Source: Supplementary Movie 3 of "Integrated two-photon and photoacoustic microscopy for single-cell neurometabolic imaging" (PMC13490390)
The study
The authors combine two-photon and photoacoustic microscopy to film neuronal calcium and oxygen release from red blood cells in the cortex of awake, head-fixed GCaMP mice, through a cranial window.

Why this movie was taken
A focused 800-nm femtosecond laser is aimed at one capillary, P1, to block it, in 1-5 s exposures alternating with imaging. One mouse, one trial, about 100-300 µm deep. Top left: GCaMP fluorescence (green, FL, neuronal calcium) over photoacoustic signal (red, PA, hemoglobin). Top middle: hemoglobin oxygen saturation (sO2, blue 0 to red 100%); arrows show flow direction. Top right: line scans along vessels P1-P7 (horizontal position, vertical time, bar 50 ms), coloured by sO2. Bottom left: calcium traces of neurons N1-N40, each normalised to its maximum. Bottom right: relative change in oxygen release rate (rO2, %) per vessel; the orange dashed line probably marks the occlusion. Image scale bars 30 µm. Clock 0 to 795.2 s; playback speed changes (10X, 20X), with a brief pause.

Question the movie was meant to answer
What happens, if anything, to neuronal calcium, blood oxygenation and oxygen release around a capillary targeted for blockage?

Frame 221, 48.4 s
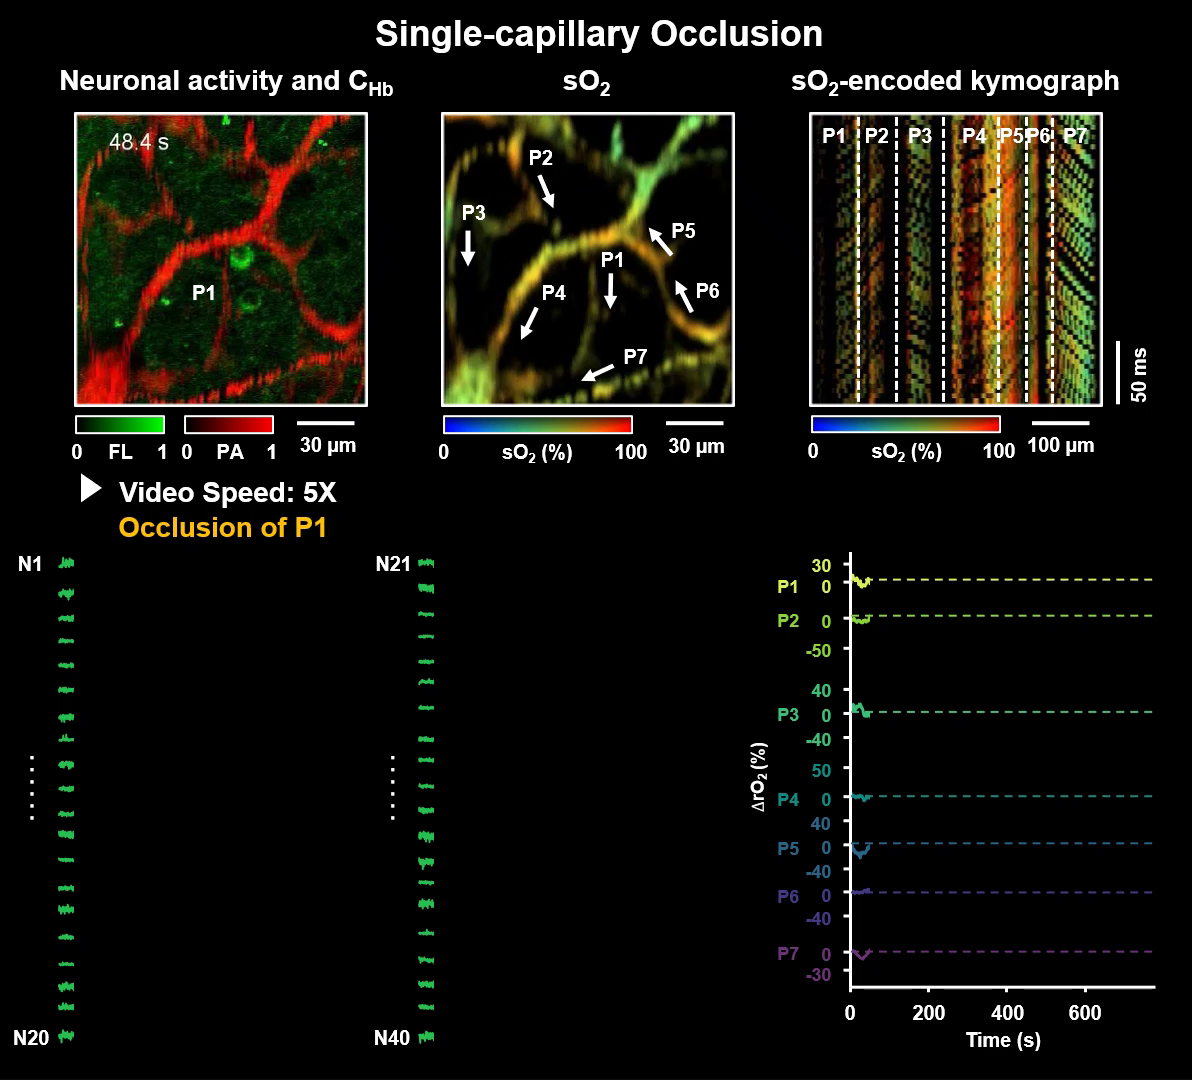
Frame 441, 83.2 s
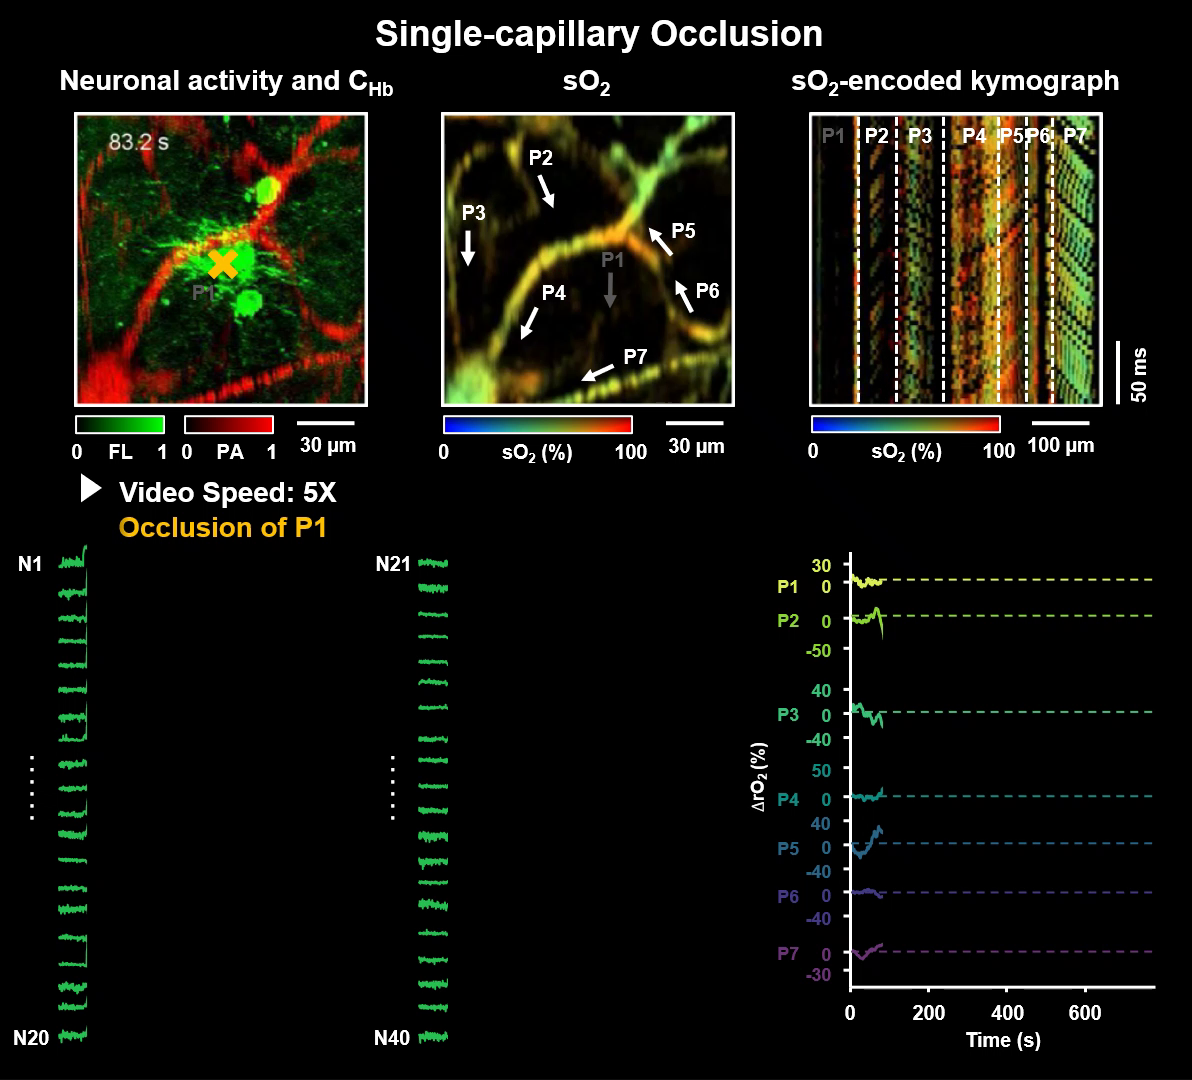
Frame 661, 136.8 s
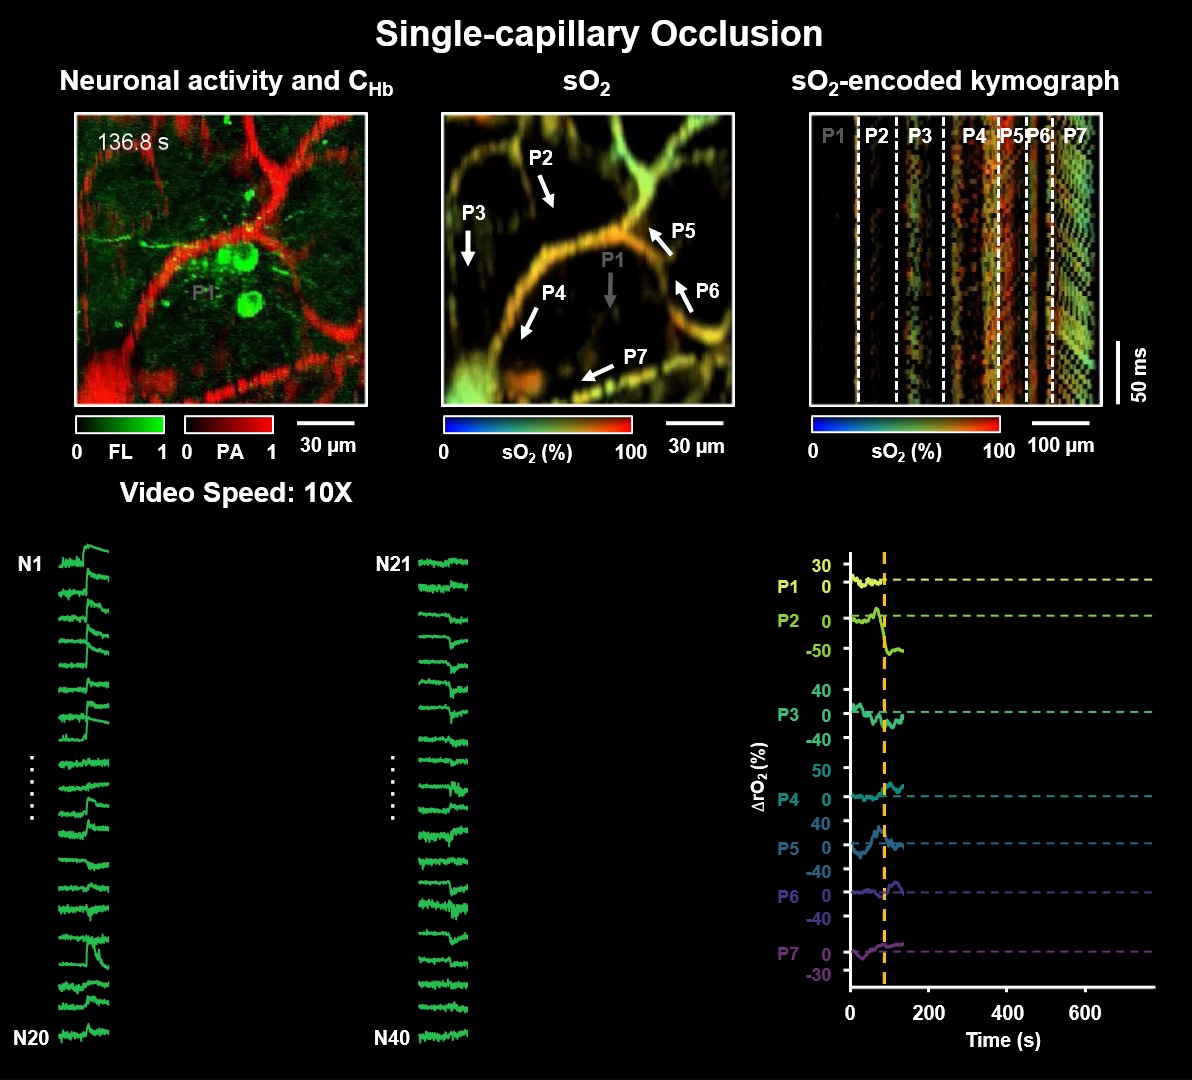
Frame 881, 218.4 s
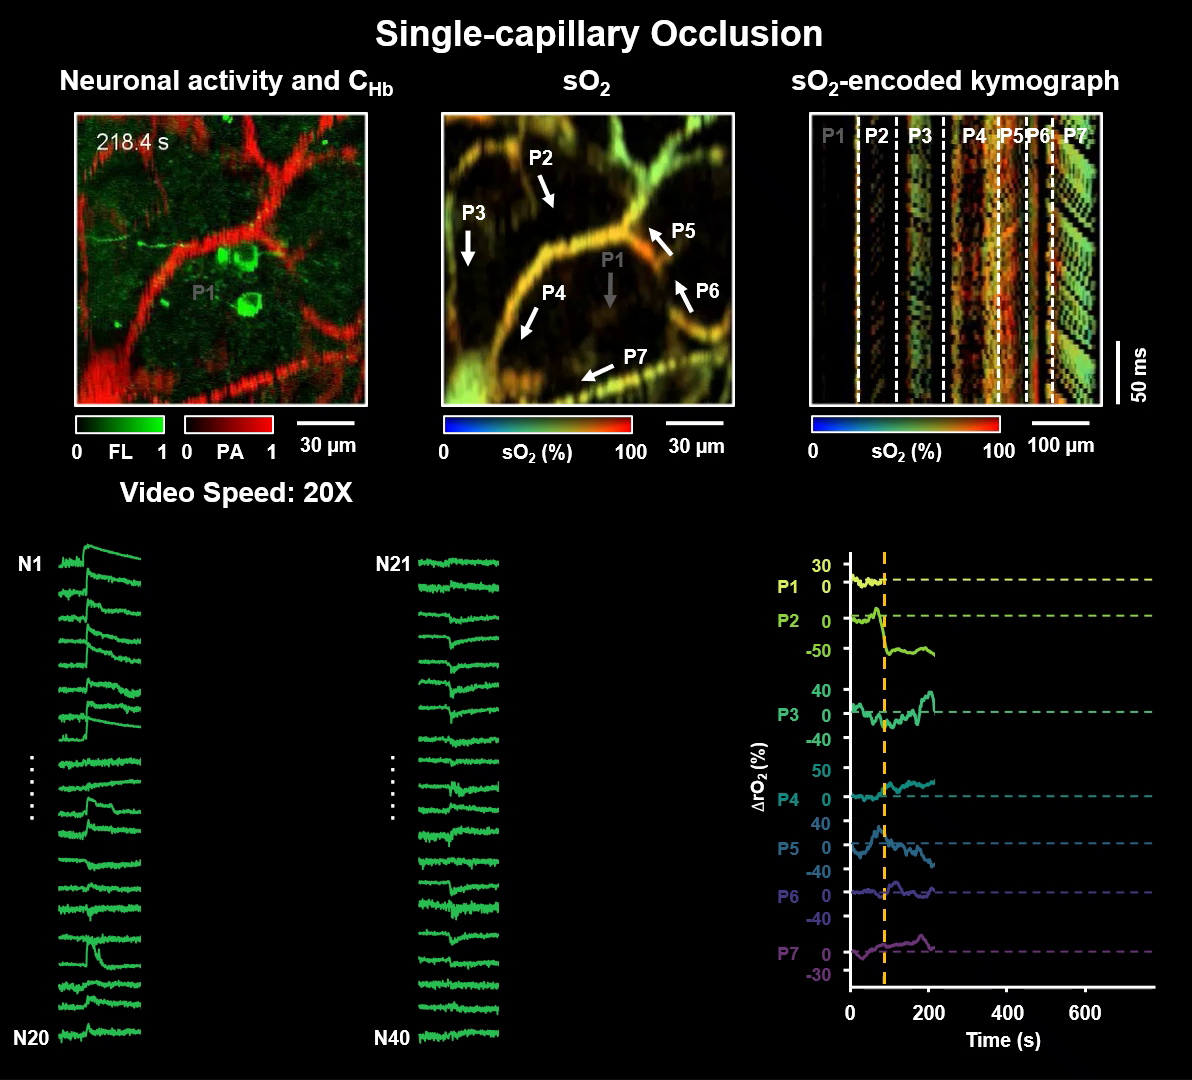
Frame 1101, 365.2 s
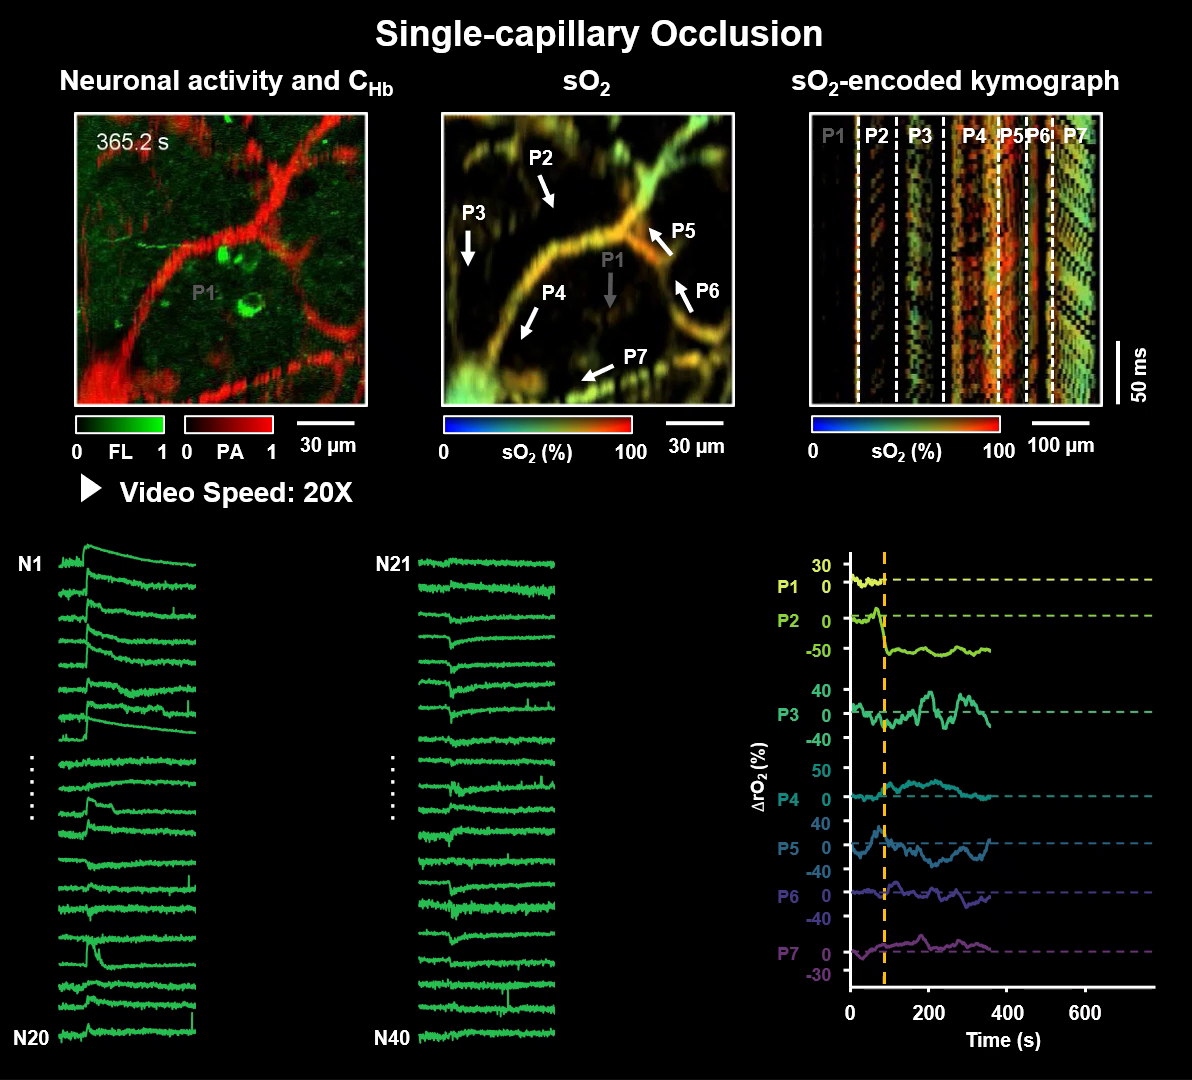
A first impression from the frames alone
Delayed shared drop in calcium signal after P1 stops, with recovery over minutes. Seen: these traces are still flat at 84.4 s (frame 502). Many have stepped down by 101 s, with the step between about 87 and 93 s, and most then climb back over minutes while a few step up. Inference: a ring of transiently suppressed neurons may surround the excited core, through recruited inhibition, released adenosine or briefly reduced supply. The lag of seconds fits a spreading signal better than direct laser light. Main rival: neuropil or background subtraction could be contaminated by the burst, and the traces recover over roughly the same time as the burst fades. That rival predicts a drop already at 83.2 s, so the delay counts partly against it. Tissue swelling with a small focal shift is another rival.

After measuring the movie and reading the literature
Shared calcium dip is a scan-line artefact
The shared, slowly recovering dip in calcium signal after a capillary is blocked is really in the recorded pixels, but it starts at once and fills only the image columns that contain the bright flash, and the same dimming appears in the columns of an ordinary whisker-responsive neuron in 10 of 10 responses, so it is most likely an imaging artefact rather than silenced neurons.

The first reader saw about half of the right-hand calcium traces step down after capillary P1 was blocked, then recover over minutes, and proposed a ring of suppressed neurons reached by a slow signal. I could not match trace numbers to places in the image, because the paper's neuron map was not available; what follows rests on the image itself. The drop is real as a recorded signal: 11 of 20 right-hand traces step down clearly. The delay is not.

Timing. The shutter is closed during laser exposure and the movie holds one image from 80.0 to 82.8 s. In the next image, at 83.2 s, regions above and below the burst are already at full depth, 14 and 10 grey levels down, and do not deepen. Right-hand traces, risers included, are drawn about 3 pixels later than left-hand ones, although both tips advance together. At 84.4 s the step had not been drawn yet.

Place. A spreading signal should make a ring. Instead, 25 of 28 cell-sized patches above and below the burst, in its own columns, drop, against 11 of 116 patches in other columns, where 29 rise. The dip shrinks as the burst fades. The hemoglobin image does not move sideways.

Repetition. In Movie 2 there is no laser manipulation. In 10 of 10 episodes when a whisker-responsive neuron brightens, the vessel-free pixels below it in the same columns lose 4.3 to 6.5 levels; other columns change by less than 1. Its rows do not drop. The one stimulation in Movie 4 gives the same upright band, though mixed with lit processes.

The best explanation is that bright cells depress the rest of their image column. The column pattern is seen; its cause, detector sag or a per-line subtraction, is untested, and my test of the scan axis was inconclusive. Brief single-cell flares in Movie 3 did not give a consistent drop, and 11 patches outside the columns dropped for reasons I cannot name.

The text I read mentions sustained activity and rising spike counts, not this dip; the review exchange concerns the burst. Known relatives are fluorescence dips from blood absorption (PMC12119086) and signal-dependent zero drift in AC-coupled detectors (PMC7933192). The message is a caution: slow dips in these traces should not be read as silenced neurons. The effect on spike counts was not tested.

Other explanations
1. Spreading physiological suppression, about 3%. For: recovery over minutes; 11 of 116 patches outside the burst's columns also drop, unexplained. Against: no lag in pixels; geometry follows image columns; 10 of 10 repeats with ordinary activity.
2. Neuropil/background subtraction contaminated by the burst, as sole cause, about 2%. For: matching time course. Against: dip is already in the displayed image. Raw traces were not available to test it directly.
3. Swelling or focal shift, about 2%. For: laser exposure could move tissue; no calcium-insensitive reference exists and axial shift was not measured. Against: lateral shift <=0.3 px, column shape, repeats without laser.
4. Blood absorption (hemodynamic occlusion, known from PMC12119086), about 1%. For: known to lower two-photon fluorescence; P1 lies in part of the lower band. Against: P1 is not in the upper band; Movie 2 drop is present in vessel-free pixels and hemoglobin signal in those columns hardly changes.

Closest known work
PMC12119086 (opened in passages): blood absorption changes two-photon fluorescence without neuronal change. Same: non-neuronal dips in two-photon signals, with decreases in GFP. Differs: blood, not scan lines. PMC7933192 (opened in passages): PMT saturation limits, and states that AC coupling of silicon photomultipliers makes the signal zero point drift and is unsuitable for imaging. Same: an electronic baseline that depends on signal. Differs: other detector, no in vivo dips shown; whether this microscope is AC-coupled is unknown. PMC13490390 (source, opened): same recording, dip not discussed in passages read. PMC5832414 and PMC10581236 (not opened, openings of abstracts only): real suppression by optogenetics, and capillary photothrombosis. Left as new: only the demonstration that this artefact is present in these three movies.

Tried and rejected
Line-jitter test for scan axis: inconclusive. Column vs row noise (1.63 vs 1.33): too weak. Single-cell flares and the 663 s event in Movie 3: inconsistent or no column drop. Target cell brightening alone before the burst: its columns about -2, others about -0.5 to +1.5, suggestive only. Lateral drift: rejected. Arteriole dilation as cause of the Movie 2 dip: rejected below the cell by vessel-free pixels in 10 of 10 episodes.

